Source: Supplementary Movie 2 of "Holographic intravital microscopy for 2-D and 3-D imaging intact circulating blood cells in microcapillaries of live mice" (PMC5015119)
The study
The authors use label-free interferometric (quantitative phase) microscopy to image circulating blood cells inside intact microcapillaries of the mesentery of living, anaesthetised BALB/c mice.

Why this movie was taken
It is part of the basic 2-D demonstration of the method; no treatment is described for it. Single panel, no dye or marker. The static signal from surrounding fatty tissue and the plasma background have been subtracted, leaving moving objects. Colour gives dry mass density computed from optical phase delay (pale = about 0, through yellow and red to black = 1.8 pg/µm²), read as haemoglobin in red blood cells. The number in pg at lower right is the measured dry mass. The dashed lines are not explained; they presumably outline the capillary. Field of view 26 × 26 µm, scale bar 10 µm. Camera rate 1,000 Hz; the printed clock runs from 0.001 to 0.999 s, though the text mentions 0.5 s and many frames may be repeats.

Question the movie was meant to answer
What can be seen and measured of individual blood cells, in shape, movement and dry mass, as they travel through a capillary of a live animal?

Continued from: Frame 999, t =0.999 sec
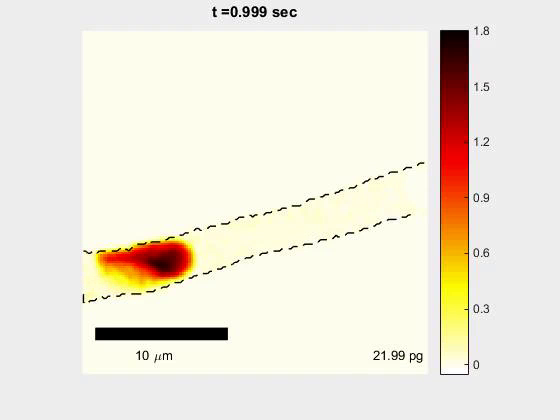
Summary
Plasma flow drives red cells in single file through a mesenteric capillary about 3–3.7 µm wide, narrower than a resting mouse red cell. Each cell fits by folding its flexible, haemoglobin-filled body into a slipper or parachute, thick cap first and hollow behind. Eleven cells appear between 0.001 and 0.999 s on the printed clock, with plasma gaps ranging from under 1 µm (fifth and sixth, by 0.511 s) to over 30 µm (by 0.943 s).

Speeds of roughly 0.1–0.3 mm/s reflect two influences, of which overall flow is the larger. Changes over time account for about two-thirds of the speed variation, and position along the vessel for about a fifth. Cells slow together when overall flow falls (0.303–0.327 s, near 0.60 s), and move about a tenth faster in the narrow stretch than average (0.251–0.289 s shows two cells differing at one moment). The cause of the flow swings is unknown. Several cells lengthen and their caps thin in the narrowing, then shorten and usually thicken at least partly beyond it, probably by elastic recoil, while their basic fold persists. Small, faint bodies, probably platelets, follow some cells (from 0.327 s), and some catch up and lodge at a cell's rear.

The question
The movie answers this partly. Shape is clear: 0.215 and 0.289 s show slippers folded toward opposite walls, and 0.551 s shows closely spaced cells with different folds. Movement is clear in relative terms, but if the record lasted 0.5 s, true speeds would be about double those I gave.

Dry mass is usable but less certain. Solo readings run from about 14 pg (first cell) to 22 pg (second and eleventh; 0.999 s), and the second holds at 22.1–22.9 pg while crossing. Measured against the plasma beside each cell, the seven cells that could be isolated before the eleventh run from about 13 to 19.5 pg, and the eleventh holds about 18–19 pg. This matches healthy mouse red cells measured by a related method (16.4 ± 3.5 pg, PMC4650620), so the printed totals probably overstate single cells by 1–3.5 pg. Cells entering or leaving and faint bodies also affect the total. Projected density cannot separate rolling from refolding, and membrane circulation is invisible.

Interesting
1. Asymmetric folds are common despite tight confinement, and fold side may relate to cell mass. In laboratory capillaries, tightly squeezed human red cells become symmetric bullets rather than slippers (PMC10994673). Here the second and eleventh cells, the heaviest even after allowing for plasma signal, carry their dense arm along one wall, whereas most others use the opposite wall. Entry from an upstream bend or branch could set the fold, larger cells might enter differently, or orientation might bias the measured mass. Confidence is high that the folds are asymmetric but low for the mass link, which rests on two cells. Many more cells, imaged in 3-D alongside the upstream branch, would test this.

2. Small bodies travel behind red cells and can catch up and stay in the rear hollow (0.389–0.453 s, 0.551–0.635 s). Cells slowing first in the wider outlet and plasma circulating between cells may both contribute. Simulations show 1 µm particles captured by that circulation (PMC5511268), which would keep platelets away from the wall. Confidence is moderate for the motion and lower for the identity: they hold only about 0.3–1 pg, but some span nearly 3 µm. A fluorescent platelet antibody with tracer particles could test both.

3. Flow swings while cell spacing varies. Successive flow peaks are about 0.06–0.14 s apart on the printed clock, too irregular to show a steady rhythm. Heartbeat pulses, or resistance changing as cells load neighbouring branches, could cause this. Confidence is high for the swings and low for the cause. Longer recordings with an electrocardiogram and network imaging would separate them.

